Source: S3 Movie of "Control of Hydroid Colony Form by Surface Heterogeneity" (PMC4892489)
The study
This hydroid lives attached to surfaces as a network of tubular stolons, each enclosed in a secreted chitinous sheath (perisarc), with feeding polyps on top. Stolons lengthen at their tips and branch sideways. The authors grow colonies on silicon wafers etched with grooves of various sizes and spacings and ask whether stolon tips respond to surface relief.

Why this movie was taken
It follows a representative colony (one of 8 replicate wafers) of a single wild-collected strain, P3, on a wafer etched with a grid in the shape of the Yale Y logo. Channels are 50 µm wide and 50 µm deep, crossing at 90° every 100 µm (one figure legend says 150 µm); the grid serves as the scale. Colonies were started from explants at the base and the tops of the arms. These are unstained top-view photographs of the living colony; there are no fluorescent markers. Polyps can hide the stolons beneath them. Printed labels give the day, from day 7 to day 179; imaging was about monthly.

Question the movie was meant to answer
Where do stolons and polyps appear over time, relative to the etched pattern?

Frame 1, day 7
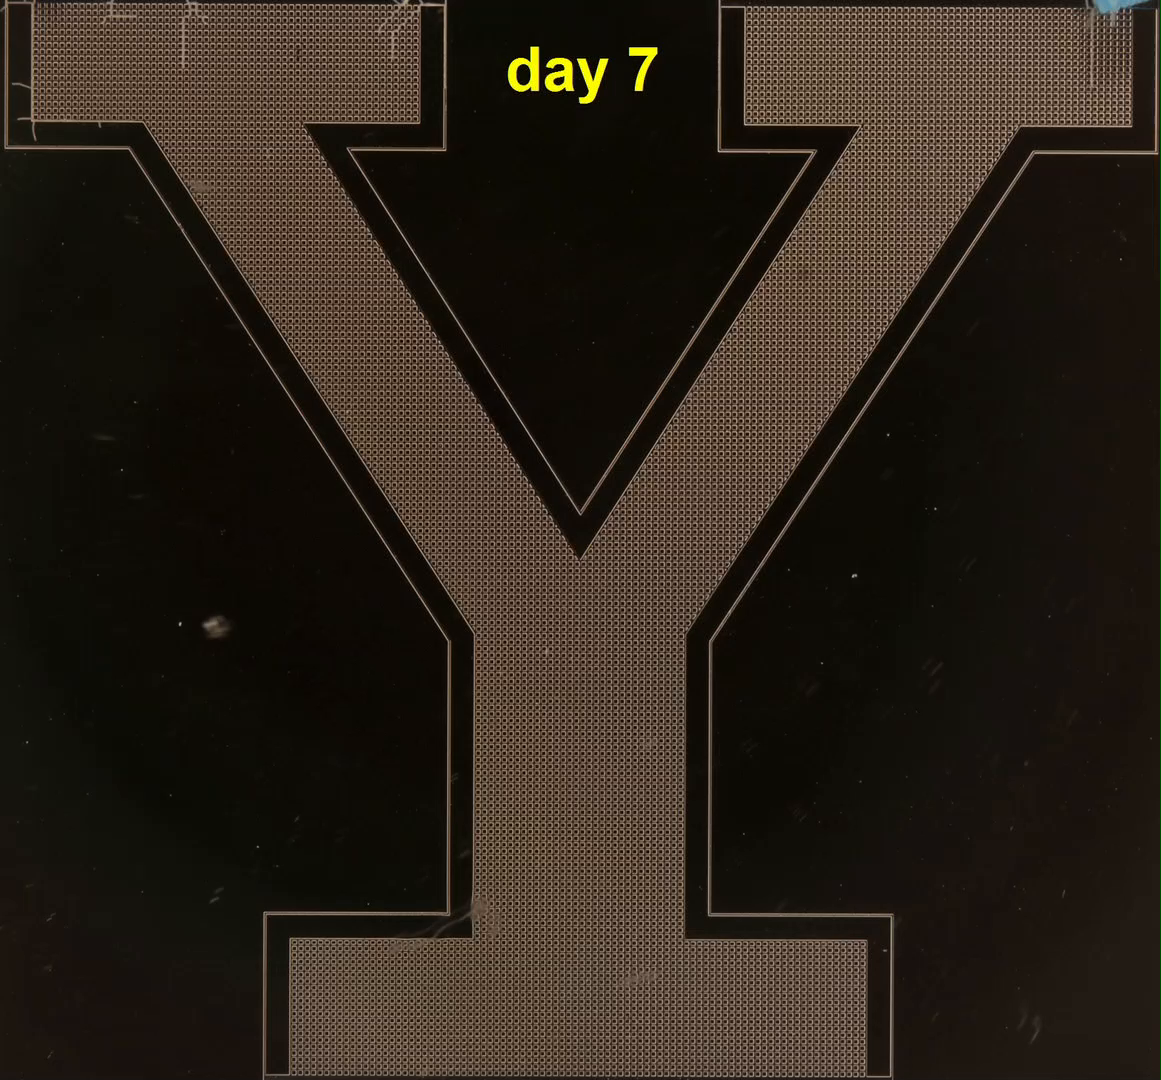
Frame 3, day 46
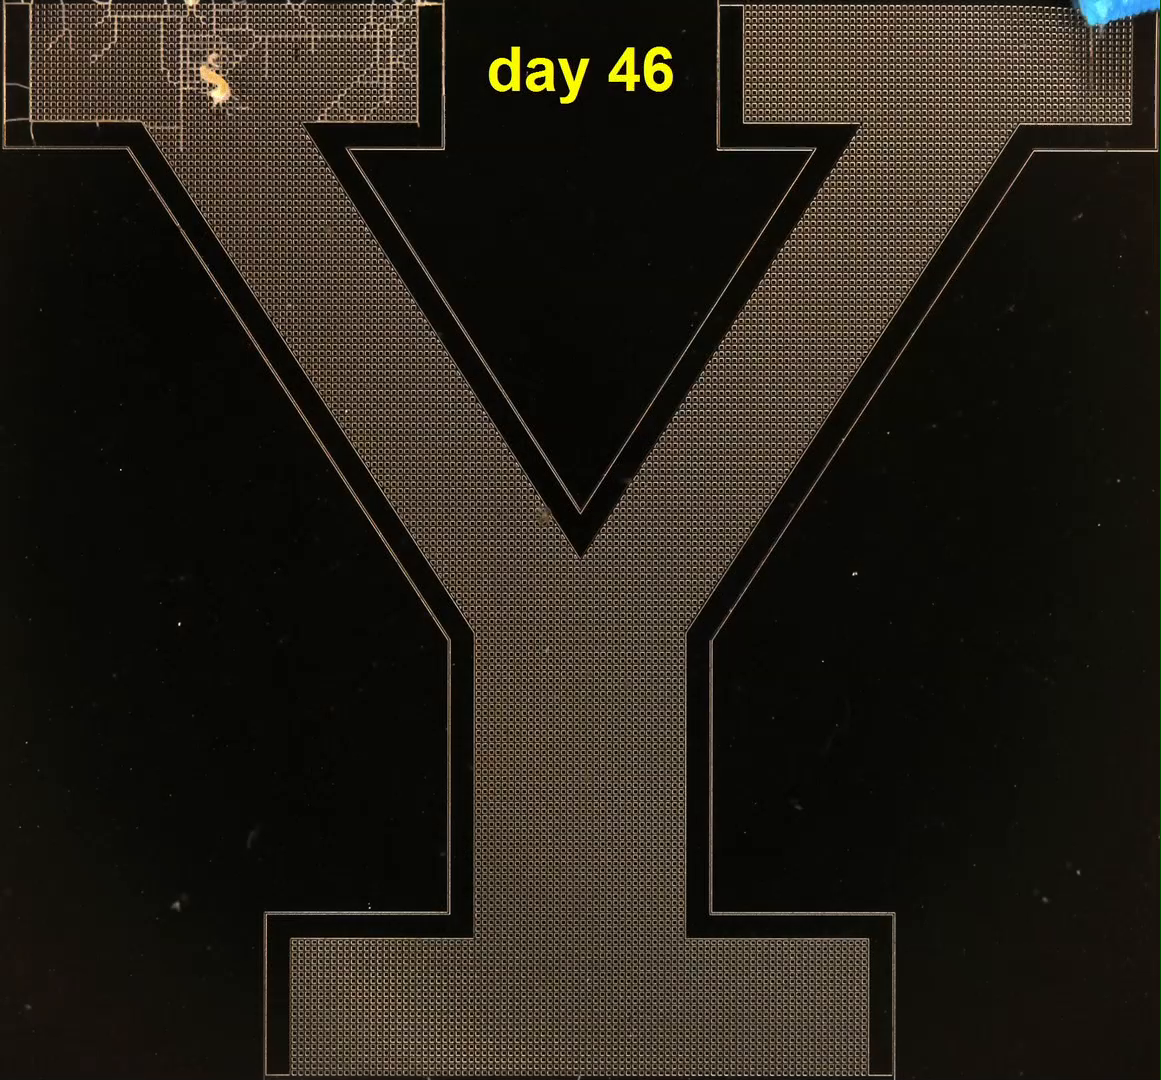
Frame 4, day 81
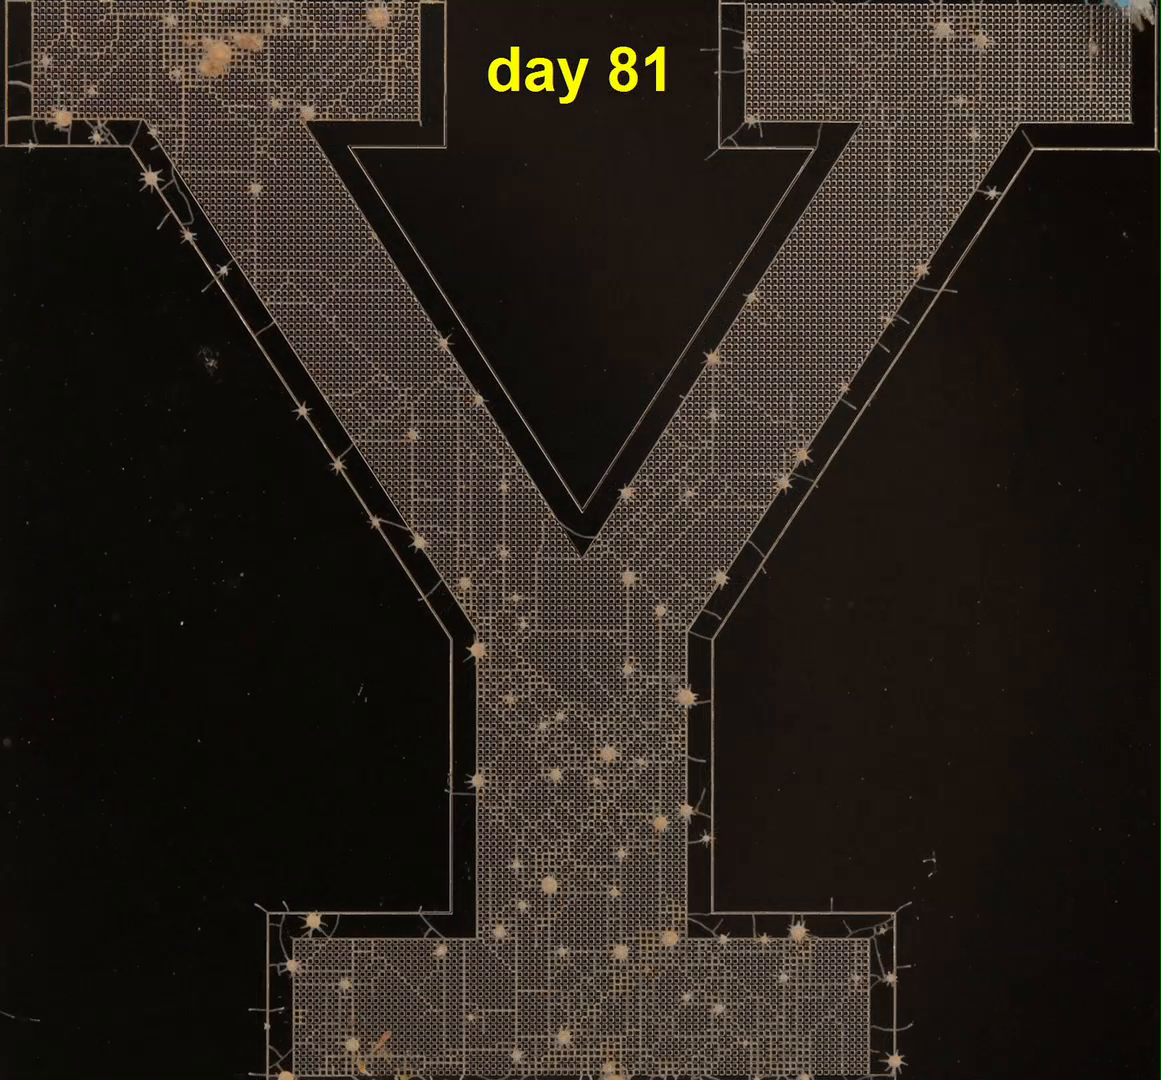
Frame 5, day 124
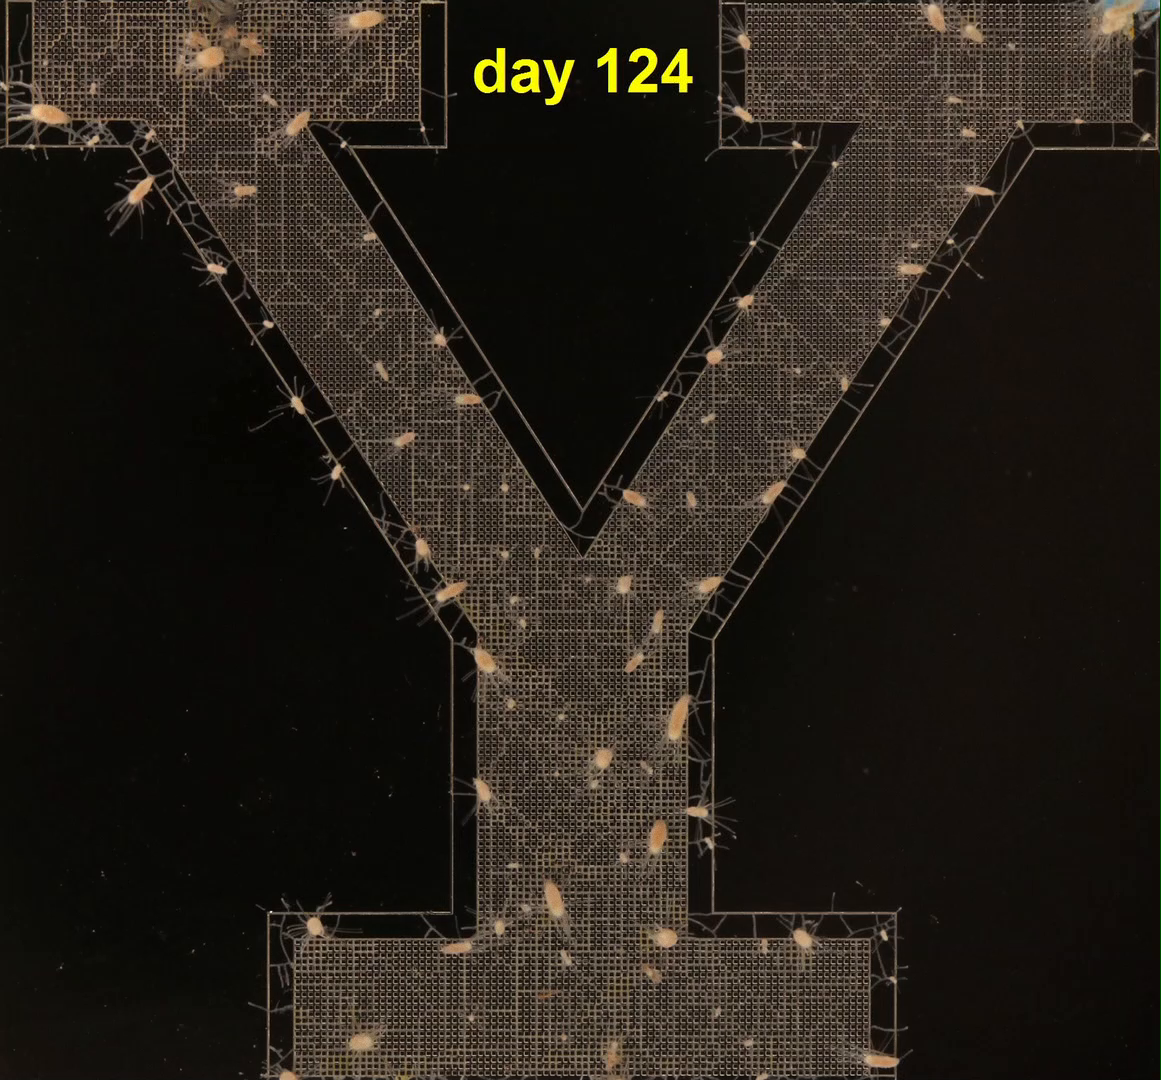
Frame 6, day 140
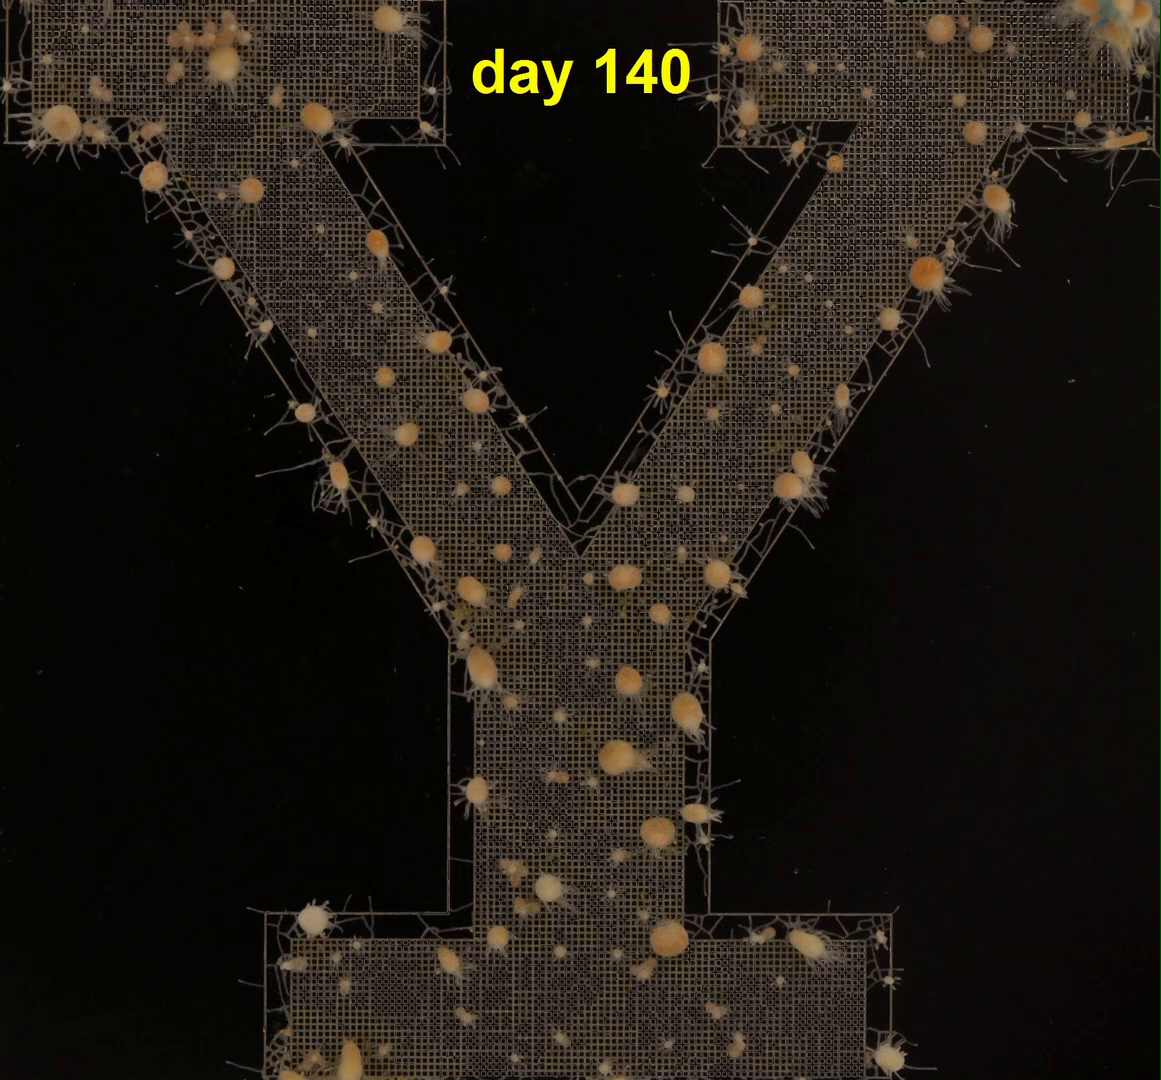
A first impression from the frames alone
Stolons run obliquely for long stretches as staircases, which implies ordered rather than random turning at successive crossings. Seen: besides long straight runs along one channel, stolons make long runs near 45° to the grid, with diamond-like patterns in the stem at day 81. Inference: a tip that chose at random at each crossing would rarely alternate turns many times in a row, so the tip may keep a preferred heading or be biased by its last turn. One mechanical guess is that a stiff, newly hardened stolon presses the tip against the outer wall after a turn. When that wall ends at the next crossing, the tip turns the opposite way. Alternatives are that some oblique runs pass over the tops of the blocks between channels, or that staircases are built from several branches rather than one tip.

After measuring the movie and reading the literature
Hydroid stolons zig-zag in order through grids
In one colony of this hydroid on a 150 µm grid of grooves, two turns at neighbouring crossings were opposite (left then right, or the reverse) in 254 of 260 cases, which produces diagonal staircases; the source paper already describes this zig-zag, and why the tip does it remains untested.

A Podocoryna stolon growing in a grid of grooves meets a choice at every crossing. The first reader saw oblique runs in the Yale Y grid and inferred that successive turns are ordered. The staircases and the order are real, but the source paper already reports the zig-zag. The cause is untested: no tip was filmed at a crossing, and no section or replicate wafer was available here.

Staircases are visible in the Y movie on days 22, 46 and 81. At 6.5 pixels per cell, tracing is broken. The lowest threshold gives 25:3, 39:5 and 105:8 opposite against same-side turns at adjacent crossings; stricter ones lose the stolons, and day 81 ends at 0:10. The sister movie S2, one colony on a 150 µm grid, resolves single stolons. I fitted its lattice, checked the traced segments by eye and read turns along unbranched chains. Adjacent turns were opposite in 254 of 260 pairs on day 7 and 583 of 611 on day 35, an overlapping region. Shuffled signs never exceeded 155 and 345. Free-ended chains agree (89:4, 128:11), so the steps are not mainly joined branches.

Two explanations remain. In the first, about 50%, the stolon drifts towards the opposite wall after a corner and turns where it ends. Averaged steps do slant from inner corner to inner corner, unlike straight runs. But contact with the wall is not resolved, a stolon almost fills its channel, and a taut tube would slant too. In the second, about 35%, the tip keeps a heading. After a same-side turn and then an opposite one, stolons carried on along the new diagonal in 15 of 15 readings on day 35, against a fixed heading; day 7 gave 5:4. The bias persists after one straight crossing (8:1, 18:6), with too few cases beyond. In the 700 µm colony it is unclear: 5:1 on day 7, 2:4 on day 42.

The paper describes the zig-zag in Fig 7C, calls repeated same-side turns rare, and proposes a wall mechanism in Fig 11D-F. Figs 6 and 9 and S1 Table add no turn counts; Fig 8 could not be opened before calls ran out. Neurospora hyphae show a comparable directional memory in microchannels, with an intracellular basis. What is left as new is modest: counts, a shuffle test and the slant, from one well-resolved colony.

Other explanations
Internal heading memory (the paper's 'constant angle of growth from its original branching point' as a cause): 35%. For: long diagonals, the bias left after one straight crossing, the forks, and the day 7 continuation result of 5:4. Against: 15 of 15 continuations on day 35. Not excluded.

Neighbour avoidance or outward growth of the colony: 8%. Could make U-turns rare, but does not by itself explain clustered turns; not tested.

Staircases joined from separate branches, or oblique runs over block tops, as the main cause: 3%. Against: free-ended unbranched chains 89:4 and 128:11, and visible steps in channels. A tip that split and lost one daughter would look like a turn and cannot be told apart in weekly images.

Independent random left/right choice: under 1% for S2, rejected by sign shuffles. For S1 it is not rejected.

Lattice or imaging artefact: under 1% for S2 (overlay).

Other or unknown: about 3%.

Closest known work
PMC4892489 (opened; the source and nearest paper): same organism, same zig-zag, rarity of same-side turns, and nearly the same wall mechanism. Left as new: the counts, the shuffle test and the averaged slant.

PMC6613077 (opened, passages only): Neurospora hyphae in microfluidic channels keep a directional memory, press on obstacles met at acute angles, show corner-cutting microtubules, and split on near-orthogonal contact. Similar geometry, but in a fungus and with an intracellular mechanism.

PMC12109565 (not opened; abstract opening): directional memory and sensing of passages compete in fungi.

PMC4659590 (not opened; search result): Podocoryna stolon tip pulsation and adhesion; no turning result in what was shown.

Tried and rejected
Checks returned no output, a check failed on a syntax error and a check only checked a file; none gave data.

Passing chains straight through T-junctions: not used as evidence on memory, because a crossbar may be two daughters of one split. Its results were a same-side excess at one intervening crossing (10:17 and 36:86), which opposes simple alternation unless forks explain it, and about even counts beyond (18:17 and 54:57), a check.

Spacing effect: not claimed. Fisher p against S2 day 7 is 0.15 for S1 day 7, and 1e-5 for S1 day 42 (1e-4 at a higher threshold); the day 42 comparison mixes age and colony density, with 6-9 pairs.

History dependence: after a previous same-side pair the next pair was opposite 8:0 (day 7) and 16:4 (day 35), against 166:7 and 334:12 after an opposite pair; too few to separate mechanisms.

S3 thresholds above 1.0x: rejected as losing most real stolons. S1 bright left-hand grid lines and the printed label were excluded by position.

